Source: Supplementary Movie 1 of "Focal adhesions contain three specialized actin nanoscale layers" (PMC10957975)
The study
The authors use live and super-resolution microscopy in human osteosarcoma (U2OS) cells to ask where two actin-binding tropomyosin isoforms, Tpm1.6 and Tpm3.2, are found relative to focal adhesions (the structures linking a cell to the matrix), and use knockout cells to test what they do.

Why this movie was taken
It is part of the basic description, in wild-type cells. It is a zoom on one migrating cell on fibronectin, filmed by TIRF, which shows only what lies close to the glass. The same region is shown in three panels: miRFP670-paxillin (left; focal adhesion marker), EGFP-Tpm1.6 (middle) and mRuby2-Tpm3.2 (right). Contrast appears inverted, so darker means more signal. A red arrow marks the same position in each panel. Images were taken 30 s apart; a clock in minutes is printed in each panel. The last frame reads only 1.00 min, so the clip may repeat. The stated scale bar is 2 µm, but none is visible in the frames checked.

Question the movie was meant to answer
Do the two tropomyosins appear at forming adhesions, and if so, when relative to paxillin, and how does each signal change over time?

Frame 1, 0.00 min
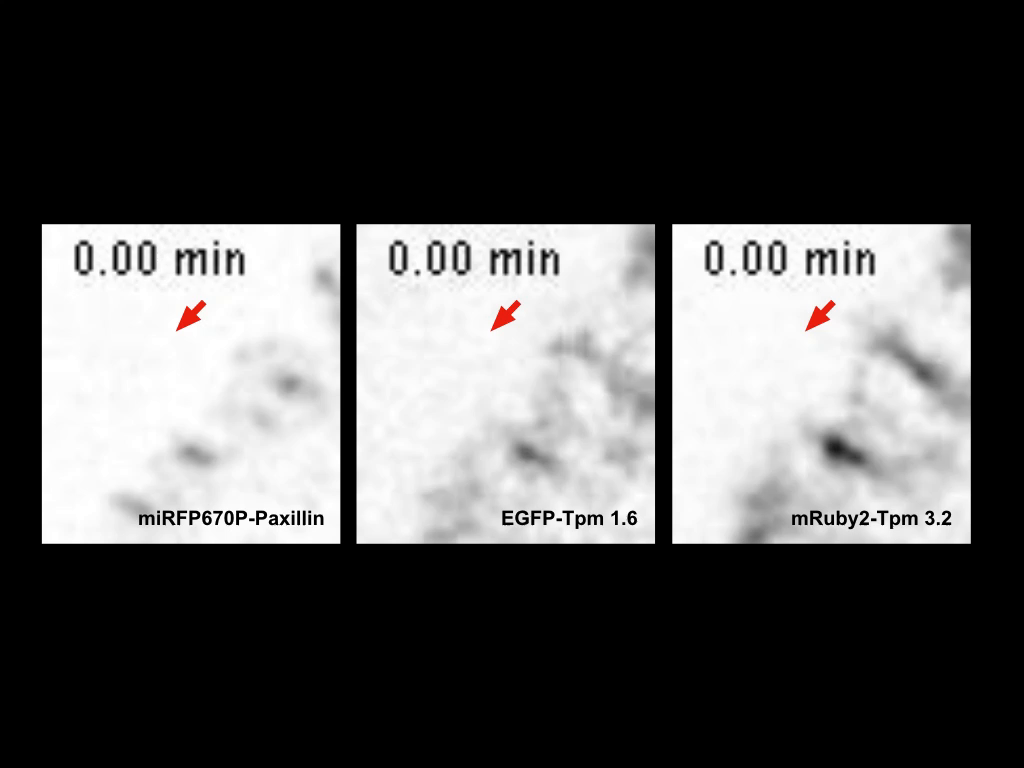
This is the edge of a migrating U2OS cell, where integrins bound to fibronectin recruit paxillin and other adaptors and couple the matrix to actin. In migrating cells generally, small adhesions form under the advancing lamellipodium; some disassemble, while others mature as actin bundles and myosin II pulls on them. Tropomyosins polymerise along actin filaments and, isoform by isoform, influence which myosins and other regulators can bind. Tpm1.6 and Tpm3.2 can therefore serve as readouts of distinct filament populations, and paxillin times adhesion assembly against their arrival.

At time zero the cell already has several adhesions along its margin, seen as discrete paxillin patches. The nearest well-defined one carries both tropomyosins: Tpm3.2 is concentrated there and tapers toward the cell interior, as expected if it decorates filaments anchored at the adhesion, while Tpm1.6 stands out less from its surrounding meshwork. Differences in expression and display scaling prevent comparing their absolute amounts. Another Tpm3.2-rich bundle lies further along the edge, near a paxillin patch, with weaker, more diffuse Tpm1.6.

The arrowed site, just beyond the visible margin, lacks detectable signal in all three channels. It is probably where the cell will protrude and build a new adhesion, so this frame provides the baseline for recruitment order.

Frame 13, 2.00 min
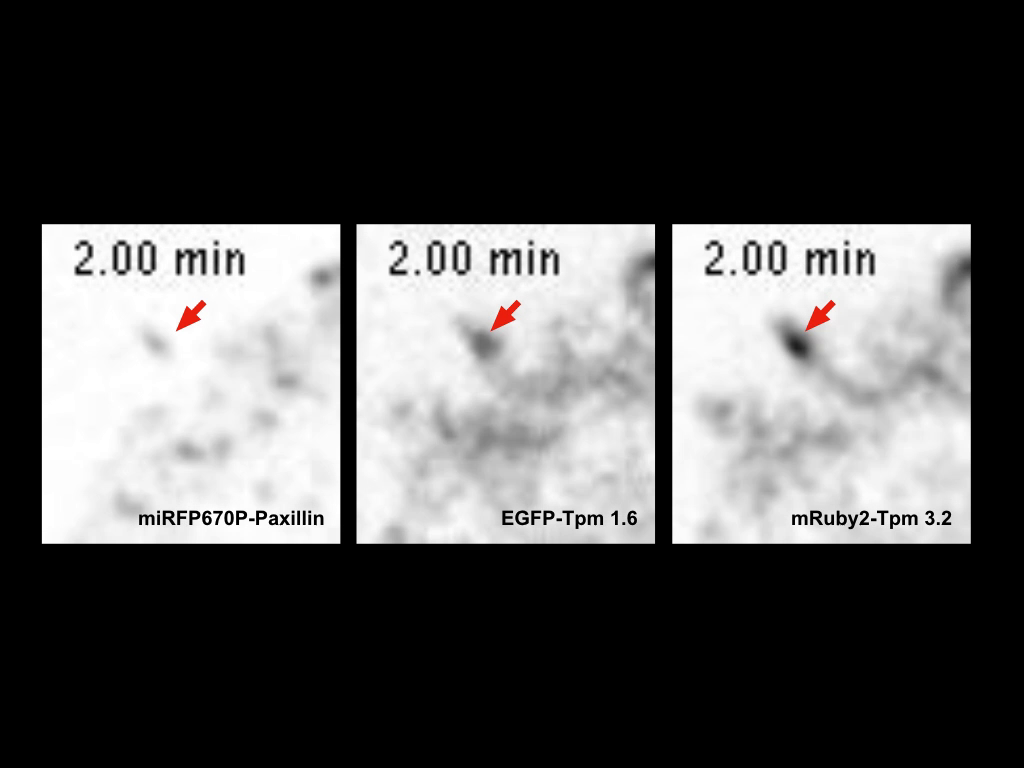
The cell has now built a new adhesion at the arrowed site, and both tropomyosins are there from its first clear appearance. The site was empty through 1.00 min. By 1.50 min a thin Tpm3.2 strand already ran through it, at about a quarter of its 2.00 min strength, with a trace of Tpm1.6 and paxillin barely above background. At 2.00 min Tpm3.2 is compact and strong and Tpm1.6 is distinct, whereas paxillin is still a small, faint patch. Assembly therefore started between 1.00 and 1.50 min. Tpm3.2 may have arrived slightly first, but 30 s sampling and different fluorophores do not allow a firm ranking.

Tpm3.2 also traces a thin curved bundle from the new site back into the cell. The adhesion has therefore probably captured or nucleated filaments, letting myosin begin to load it.

The older adhesion behaves differently: its Tpm3.2 focus weakened sharply within 30 s and Tpm1.6 dispersed into meshwork, while paxillin persisted through 1.00 min before fading. The tropomyosin signal thus changes faster than the paxillin scaffold. Filaments may have been lost, but in mouse fibroblasts Tpm3.1, a close relative of Tpm3.2, exchanges on bundles within about a minute, largely independently of actin turnover (PMC5158027). Bundles lifting out of the TIRF field could also contribute.

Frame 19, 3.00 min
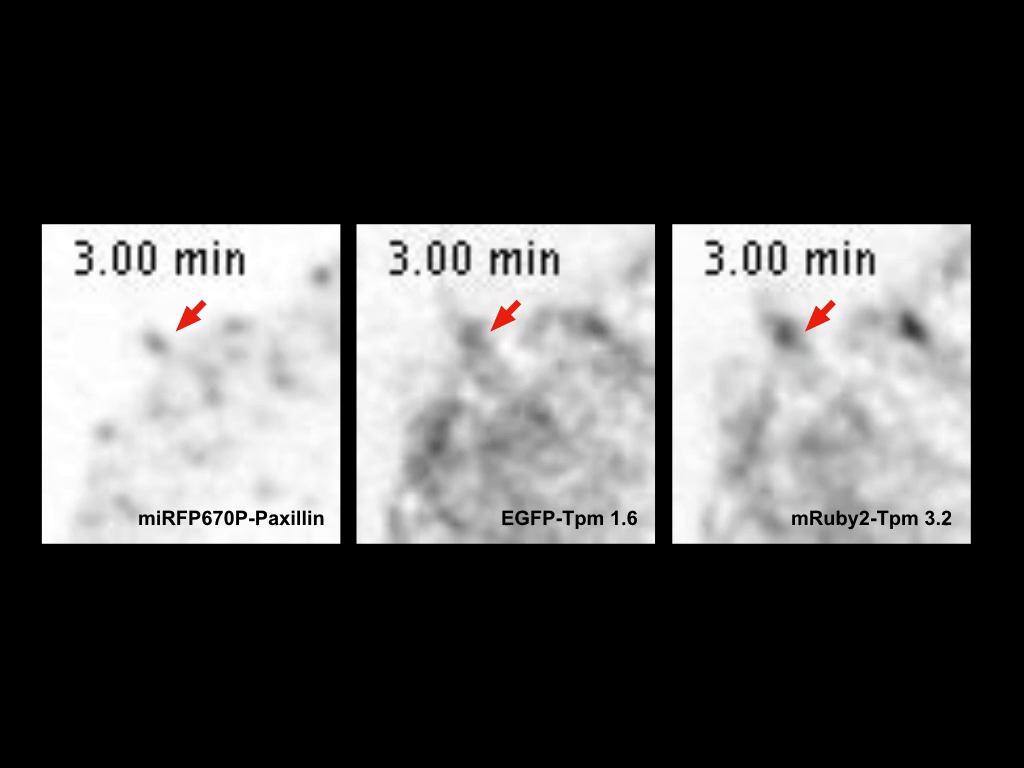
The new adhesion is keeping and strengthening its paxillin scaffold while remodelling the actin attached to it. Paxillin stays faint at 2.50 min and is more distinct by 3.00 min. Tpm3.2 instead drops from its compact peak to a thin fork at 2.50 min, then partly recovers; Tpm1.6 also falls and becomes diffuse. The curved Tpm3.2 bundle is gone by 2.50 min, so its link to the adhesion was brief, weakening my suggestion that it had begun sustained loading.

A second adhesion may be starting farther along the edge. Both tropomyosins flare there at 2.50 min while paxillin is only a trace, then Tpm3.2 weakens and Tpm1.6 spreads; paxillin more than doubles into a spot beside the flare by 3.00 min. Tropomyosin-coated filaments may therefore precede clear adhesion assembly at this site, although ruffling into the TIRF field could produce such a flare and both isoforms brighten along much of the edge. At the opposite end of the margin, an older paxillin spot outlasts its dense tropomyosin signal, again showing the tropomyosins changing faster than the scaffold. The margin has meanwhile filled in around the new adhesion, consistent with protrusion.

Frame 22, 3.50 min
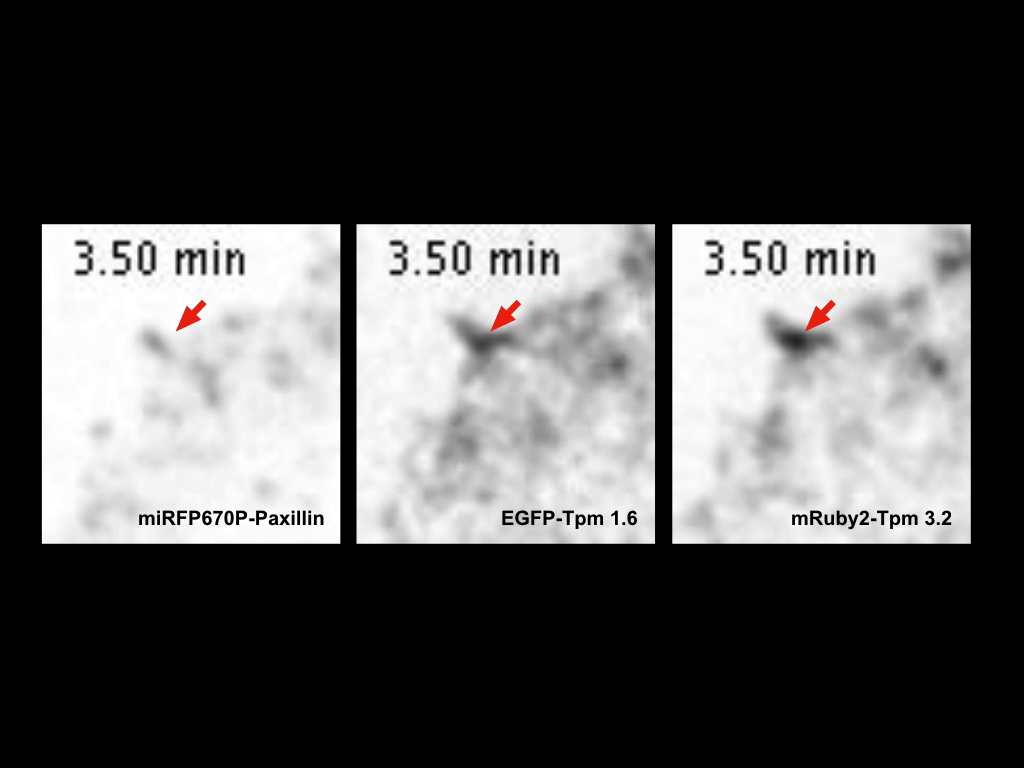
The adhesion at the arrow has gained a second, stronger load of tropomyosin-coated filaments on a paxillin scaffold that already existed. Between 3.00 and 3.50 min Tpm1.6 and Tpm3.2 rise together into a matching branched shape: one limb overlaps the paxillin patch, the densest part lies just inside it, and another limb runs along the margin. Paxillin stays faint and becomes slightly more elongated, so filament recruitment is not simply tracking scaffold size. The adhesion is probably recapturing or assembling bundles, including one along the edge, but myosin loading is not shown. Closer membrane contact could add to the signal, though paxillin does not brighten in parallel.

Behind the adhesion, a paxillin streak first visible at 3.00 min strengthens a little without a comparable tropomyosin focus, while the interior tropomyosin meshwork thins. Farther along the edge, the previous Tpm3.2 focus is gone and both isoforms mark new places. The paxillin spot that followed the 2.50 min flare weakens by about a third but stays where it was, so it may still be a developing adhesion.

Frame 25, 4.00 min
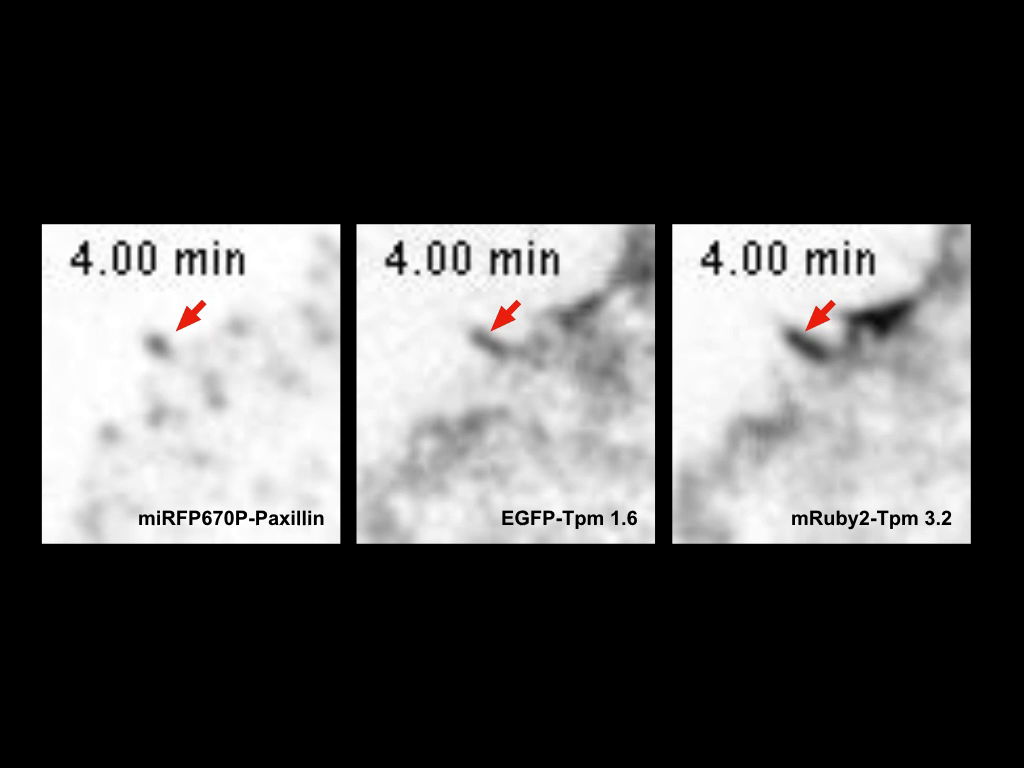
The arrowed adhesion has resolved its branched actin into one short, straight bundle while its paxillin scaffold strengthens. Paxillin condenses into a denser, more compact patch. Tpm3.2 forms a rod whose outer end overlaps that patch and whose inner end points into the cell, as expected for filaments anchored at an adhesion; the limb along the margin is gone. Tpm1.6 takes the same shape but weakens more visibly, so the isoforms share the bundle while changing by different amounts. Myosin tension could have aligned these filaments, but selective loss of the side branch would look similar.

Farther along the edge, Tpm3.2 gathers within 30 s into a dense wedge lining the concave margin, with a weaker Tpm1.6 band. Only a faint paxillin spot, little changed, lies near one end, so this is probably an edge bundle more than an adhesion-sized structure; membrane settling onto the glass could add to it. The paxillin streak behind the adhesion has become a compact spot, still without a matching tropomyosin focus.

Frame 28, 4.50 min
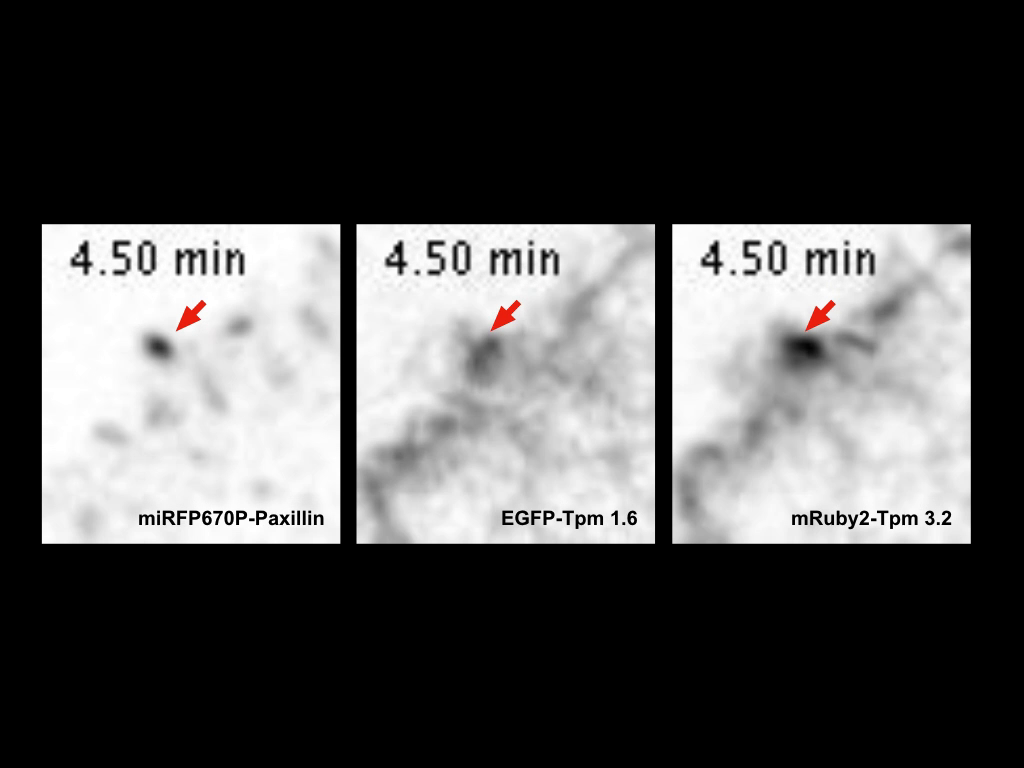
The arrowed adhesion has strengthened its paxillin scaffold markedly while reorganising its filaments again. Paxillin becomes dense at the same site, consistent with growth and maturation rather than turnover. The straight Tpm3.2 rod collapses into a compact, intense focus that overlaps the paxillin and extends just inside it; Tpm1.6 becomes a broader, more diffuse patch. The isoforms thus remain together but now differ in compactness. The bundle geometry lasted no more than about a minute, so it was not yet a stable stress-fibre anchor.

The margin beside and behind the adhesion fills with both tropomyosins and straightens, probably through protrusion, although membrane settling into the TIRF field could contribute.

Farther along, the Tpm3.2 wedge breaks into a small edge focus and a thin bar, while the nearby paxillin spot strengthens between them. I called the wedge mainly an edge bundle; it may instead have accompanied early adhesion assembly. The paxillin sites behind the arrowed adhesion weaken only slightly: the spot on its inward side spreads back into a faint streak, so it remains a possible second anchor there.

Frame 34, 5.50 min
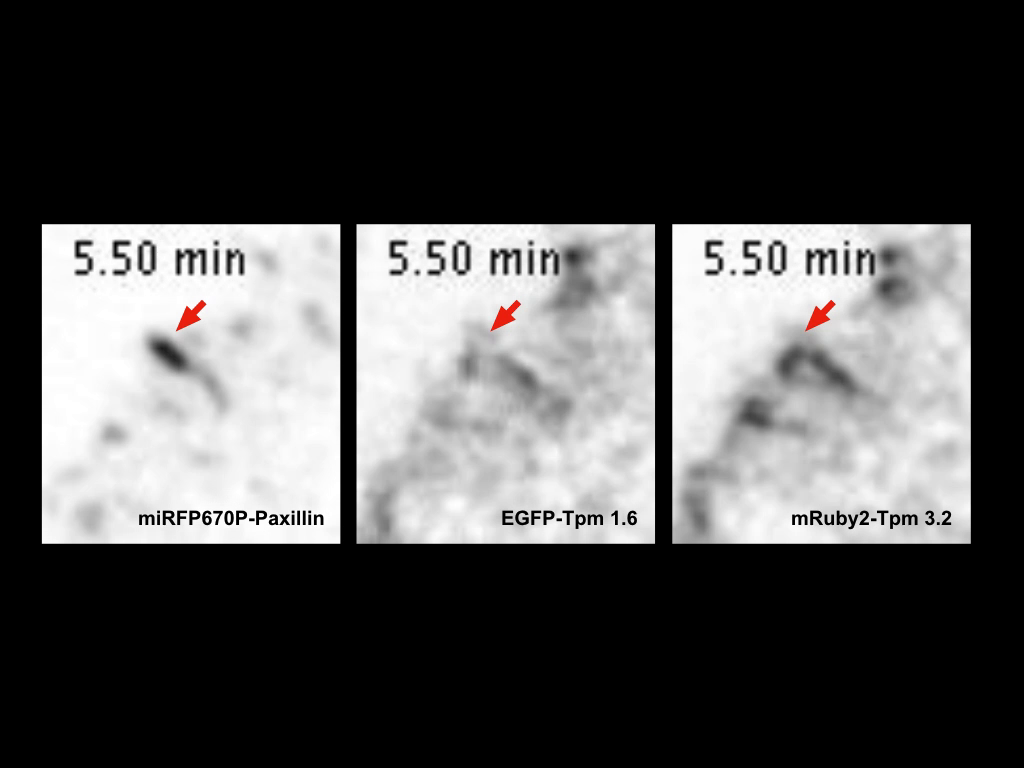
The arrowed adhesion is now maturing. Its paxillin scaffold lengthens inward from a compact patch to a rod by 5.00 min and is about 1.6 times its 4.50 min length by 5.50 min. The rod reaches the paxillin streak that has sat behind it since 3.00 min, so the faint tail into the cell is largely an earlier site being joined rather than new growth from the rod. Pulling along this axis is a possible driver, but neither myosin nor force is reported here.

The tropomyosin pattern changes quickly while the scaffold grows. By 5.00 min the intense Tpm3.2 focus has collapsed to a weak oblique streak and Tpm1.6 has spread into a meshwork. By 5.50 min both occupy the same hooked pattern: a short arc near the paxillin rod's outer part and a straight inward limb along the rod and its tail. This is probably a newly organised bundle aligned with the scaffold. Its small sideways displacement from paxillin recurs across the recording, so it is probably image registration rather than biology.

Farther along the edge, the nearby paxillin spot weakens by about a quarter at 5.50 min, so the early adhesion I proposed there may not be stabilising. Tropomyosin foci instead appear elsewhere along the margin, with little or no matching paxillin.

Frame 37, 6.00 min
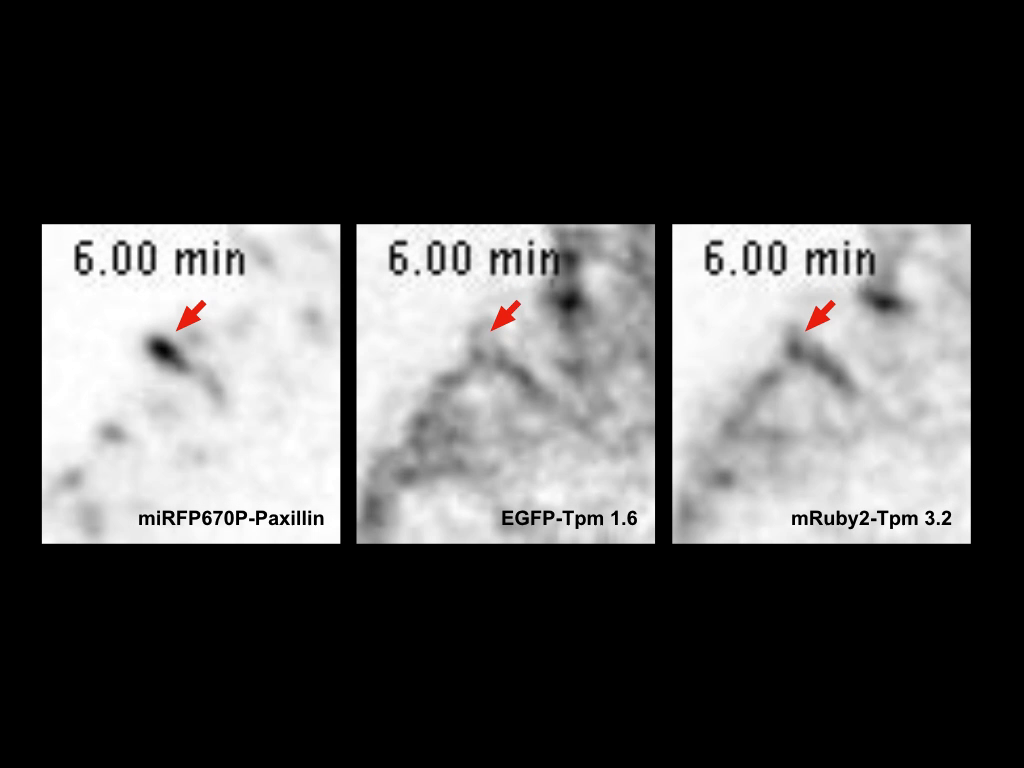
The arrowed adhesion is holding on to its inward bundle while a second set of filaments joins it along the cell edge. The straight limb seen at 5.50 min persists in both Tpm1.6 and Tpm3.2, along paxillin's tail. The short arc has given way to a limb running along the margin, so the two bundles now meet near the adhesion's outer end. The adhesion has probably become a junction between an edge bundle and a radial one. In U2OS cells radial bundles anchored at a single adhesion are dorsal stress fibres, which lack myosin II and bear tension only through the contractile arcs they meet (PMC4714978), so the inward bundle need not contract itself. Two frames cannot establish lasting stability.

The paxillin rod and tail barely change, so the filaments are again rearranging on a steadier scaffold.

Along the margin behind it, the Tpm3.2 focus disperses while the neighbouring paxillin spot strengthens slightly, and another small paxillin spot grows farther back. On the other side, both tropomyosins condense into a dense focus without matching paxillin, so their clustering alone does not mark an adhesion. Tpm1.6 also rises broadly across the cell, partly perhaps through closer contact with the glass.

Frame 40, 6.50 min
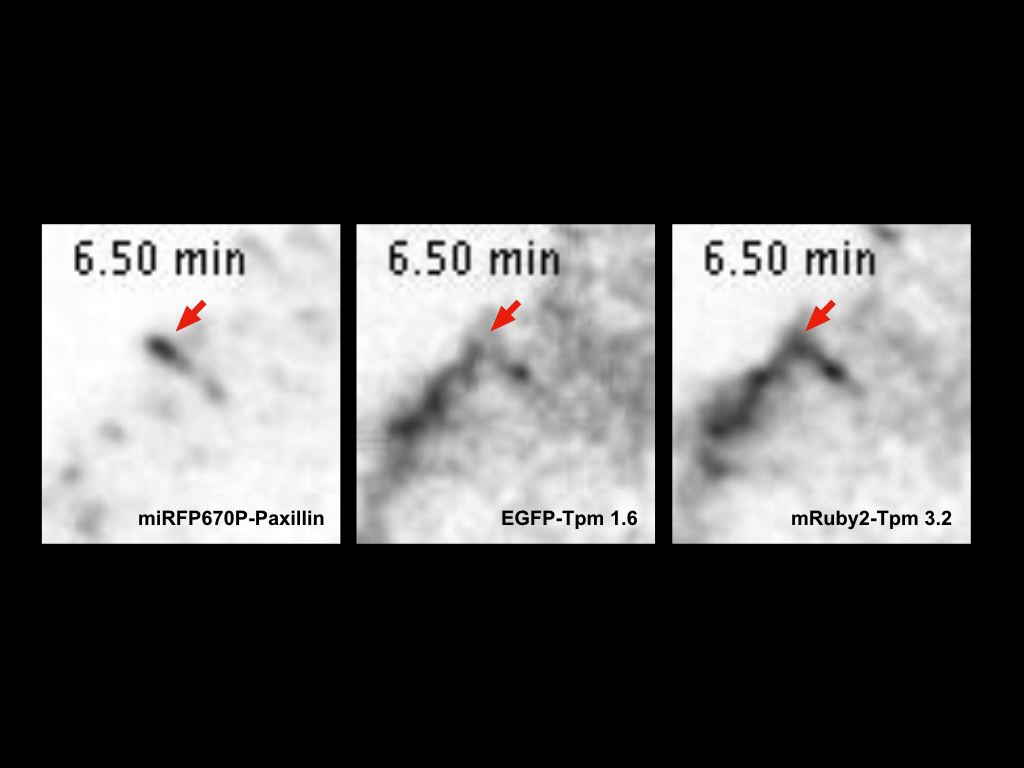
The arrowed adhesion is keeping its inward filaments while the cell packs many more into the edge bundle that meets it. Tpm1.6 and Tpm3.2 both build up within 30 s into a thick band along the margin, running from the adhesion's outer end to near the next paxillin spot. That spot weakens by about a third as the band thickens, so the band is not visibly reinforcing an adhesion at its far end; closer membrane contact could add to the signal.

The inward bundle has now lasted about a minute in Tpm3.2, longer than the earlier arrangements, and it gains a dense focus between the paxillin rod and its tail. Tpm1.6 shrinks to a short focus at the same place, so the isoforms share a site but differ in extent. Paxillin dims by about a fifth at its densest point and thins along the whole rod, while the tail holds steady, so the scaffold has passed its densest stage just as the edge band peaks.

On the other side, the dense tropomyosin focus vanishes without acquiring paxillin, so it was transient. The broad Tpm1.6 rise across the cell interior remains.

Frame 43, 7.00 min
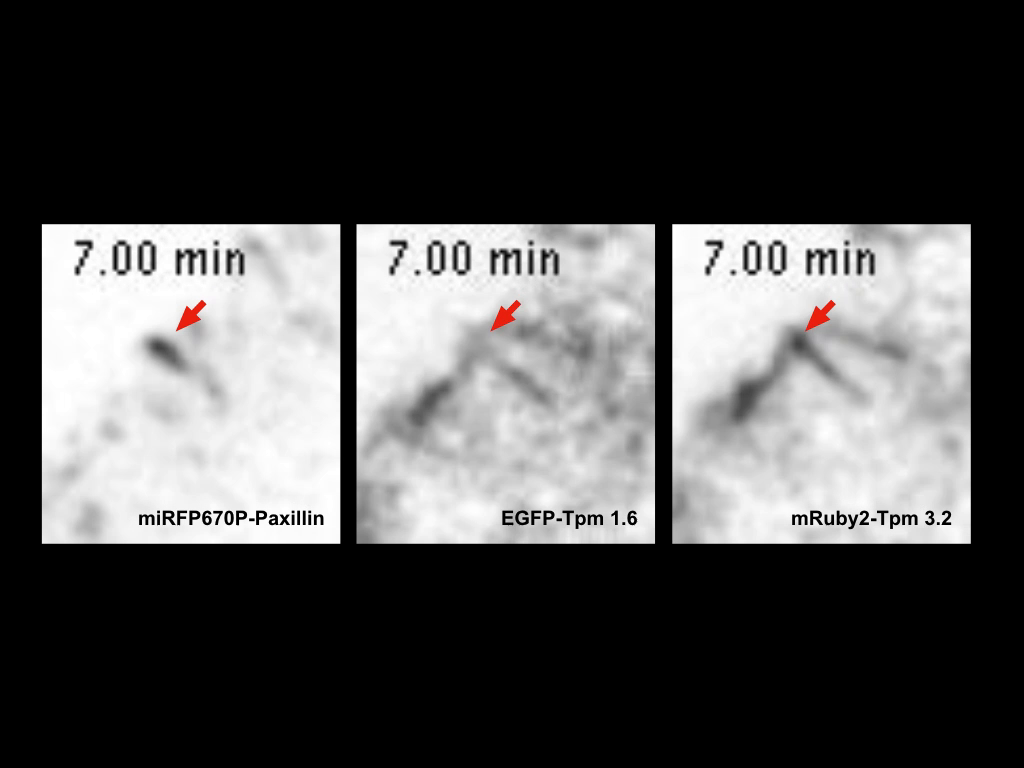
The arrowed adhesion is consolidating its inward filaments into a longer, straighter bundle while the edge band thins. The dense Tpm3.2 focus between the paxillin rod and its tail disappears, leaving an even, tapering bundle with a compact focus at its outer end. Tpm1.6 extends from a short focus into a matching line but stays faint at that outer end, so the isoforms share the shaft more clearly than the tip. This arrangement has now lasted about 1.5 min, which makes a persistent bundle anchored at the adhesion more plausible, although force is not measured.

Paxillin's rod is little changed, slightly weaker, and its tail fades a little, so the scaffold neither regrows nor shifts along the axis while the filaments straighten.

The edge band withdraws to a dense segment joined to the adhesion by a thinner strand, without stronger paxillin at the neighbouring spot, so a stable bridge between the two adhesions looks unlikely. On the adhesion's other side, a new Tpm3.2 bundle fans into the cell alongside patchier Tpm1.6, probably newly assembled or settling into the TIRF field.

